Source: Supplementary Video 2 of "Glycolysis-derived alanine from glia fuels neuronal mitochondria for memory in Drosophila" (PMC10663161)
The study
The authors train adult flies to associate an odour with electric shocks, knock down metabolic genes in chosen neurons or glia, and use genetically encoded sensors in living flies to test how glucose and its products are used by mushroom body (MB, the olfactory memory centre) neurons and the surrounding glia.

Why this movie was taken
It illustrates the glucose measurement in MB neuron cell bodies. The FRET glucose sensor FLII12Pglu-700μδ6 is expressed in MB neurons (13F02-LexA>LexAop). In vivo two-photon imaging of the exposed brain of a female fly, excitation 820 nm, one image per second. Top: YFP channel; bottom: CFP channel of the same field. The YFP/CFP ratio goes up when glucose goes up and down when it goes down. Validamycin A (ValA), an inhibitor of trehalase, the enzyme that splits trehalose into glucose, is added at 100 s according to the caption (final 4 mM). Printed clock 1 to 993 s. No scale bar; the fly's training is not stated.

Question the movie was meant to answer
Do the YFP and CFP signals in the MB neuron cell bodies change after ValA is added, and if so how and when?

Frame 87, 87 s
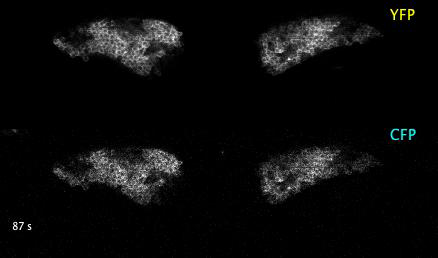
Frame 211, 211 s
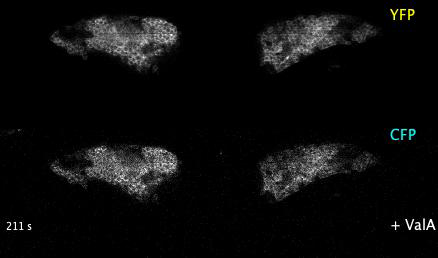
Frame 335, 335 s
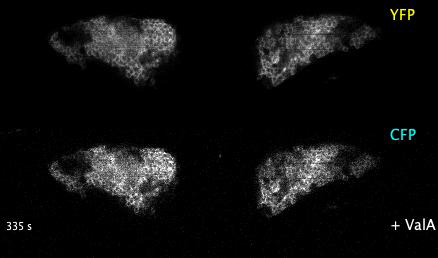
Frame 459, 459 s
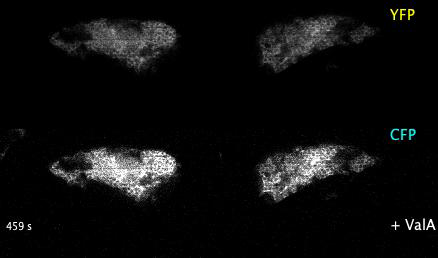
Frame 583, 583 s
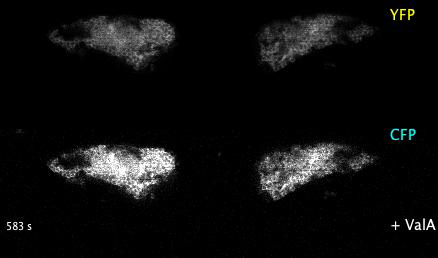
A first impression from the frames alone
Depletion is synchronous across regions and hemispheres, with no visible front. Twelve regions in each cluster reach half their fall within about 15 s of each other and follow nearly one curve, although the fall takes minutes. A drug front diffusing from the exposed surface, or subtypes burning glucose at different rates, would be expected to spread the timing. This suggests that these somata draw on one well-mixed supply, perhaps through coupled cortex glia, or are limited by a common upstream step. Glial coupling is my inference. All somata lie in one optical plane, so a gradient in depth could be missed.

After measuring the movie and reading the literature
Memory neurons lose glucose nearly in unison
In one fly, after a drug blocks the making of glucose from trehalose, small groups of memory-centre cell bodies on both sides of the brain lose their glucose signal over several minutes with the steep part of the fall timed alike to within about 15 seconds, although one patch runs some 4 to 5 seconds late and the start of the fall is too shallow to time.

The cause of the synchrony cannot be tested with this movie, so the claim kept is about timing in one fly. When trehalase is blocked, glucose in mushroom body cell bodies falls over minutes. After correction of the strong brain motion, the steep part of the fall is closely aligned. Of 24 regions, 23 lie within 5 s of their cluster's curve; of 116 small blocks, 97 lie within 5 s and 113 within 10 s. The two clusters differ by about 1 s.

Several measurements limit this. At about the width of one soma, 77 of 334 blocks are more than 5 s off and 17 more than 10 s, and part of this is reproducible. The first tenth of the fall scatters over 51-73 s; the curve is shallow there, so a common onset is not shown. A medial patch on the right runs 3.5-5 s late in every window. Dimmer blocks tend to be later, so optics may contribute. An injected 20 s ramp came back fully on the left but only at 0.66 of its size on the right.

Still, independent delays of 10 s SD or more would have given more spread than is seen, even with blur and noise; the estimate for single somata is 6-8 s, about 3% of the delay. Display clipping is not the cause.

What follows for biology is modest. The drug droplet covers the brain, and diffusion over such distances is quick, so the lack of a lateral front says little. Small variation between cells is what local exchange of glucose would give. It is also what nearly identical cells, or one common upstream step, would give. The match between two separate clusters speaks for a common cause or equal demand rather than one mixed pool. The paper's effects of training and glial nebu show that drug entry alone does not set the time. Glial gap-junction coupling remains a guess. Depth order and Kenyon cell subtypes were not seen.

A sudden 13% ratio step at 71-73 s goes with a change of optical section; the lag fits begin after it.

The paper averages whole clusters and plots mean curves; no spatial timing was found. Neither other movie is a repeat. The nearest opened outside paper reviews fuel sharing through astrocytes in mammals, and the original assay paper could not be read. Local ValA, shallow-to-deep stacks and single-soma traces across flies would decide.

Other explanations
1. Autonomous cells with nearly equal reserves and rates, no exchange: 0.25. For: all are Kenyon cells, and separate clusters match. Against: needs about 3% variation (6-8 s), small for metabolism (inference). Not excluded.
2. Common upstream step (drug entry, trehalase inhibition, washout into the droplet): 0.2. For: explains left-right equality without contact. Against: the fall is faster after spaced training, and this difference is lost with glial nebu knockdown, so this step alone does not set all of the time.
3. Cortex glia gap-junction syncytium as the main mixer, the reader's idea: 0.07, wholly untested; the source text gave no passage on gap junctions or innexins.
4. Synchrony made by optical blending, motion, registration or clipping: 0.03. Against: simulated delays of 10 s SD or more survive blur and noise, and unclipped pixels agree. For: the right-side injected ramp was under-recovered (0.66), and brain motion mixes neighbouring somata.
The reader's expected diffusion front is a weak argument: the droplet covers the brain, and diffusion over tens of micrometres takes seconds to tens of seconds (established knowledge). Within the plane, lag correlates only weakly with distance from the cluster edge (r -0.28 left, +0.20 right) or below its upper border (+0.21, -0.24), with opposite signs on the two sides. True depth is untested, and Kenyon cell subtypes were not identified.

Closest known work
Nearest opened: PMC10663161 (source): same assay and averaged sigmoidal curve. Left as new: the within-cluster and left-right timing, in one fly.
PMC4158791 (opened at passages): review of fuel sharing in mammals; lactate equilibrates by transporters and diffuses through coupled astrocytes about 50 µm, and glucose can diffuse from an astrocyte to neurons. Same idea of a shared fuel pool; differs in species, metabolite and method, with no depletion timing in the passages read.
PMC13178545 (opened at passages): metabolite imaging in flies, cites neuronal glucose uptake; no ValA timing in the passages read.
PMC4139190 (abstract only): glial gap junctions synchronise fly stem-cell reactivation; other process.
Not readable: PMC8411112, de Tredern et al. 2021, origin of the assay, and Volkenhoff et al. 2018 (seen as a citation). Either may show soma-level data.

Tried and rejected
My first draft called the early fall tight; checking showed a 51-73 s range at 10% fall, so the claim is limited to the steep part. It also said independent delays of 20 s would give at least twice the spread; with noise and repeated seeds the factor is 3.2 left and 2.4 right, and the soma estimate changed from 7-9 to 6-8 s. Unregistered column strips differ by up to about 5.5 s among themselves. Glial half-times rejected as unreliable. The step at 71-73 s was not taken as a glucose response because the optical section changes with it. First registration run gave no output, repeated in a check.

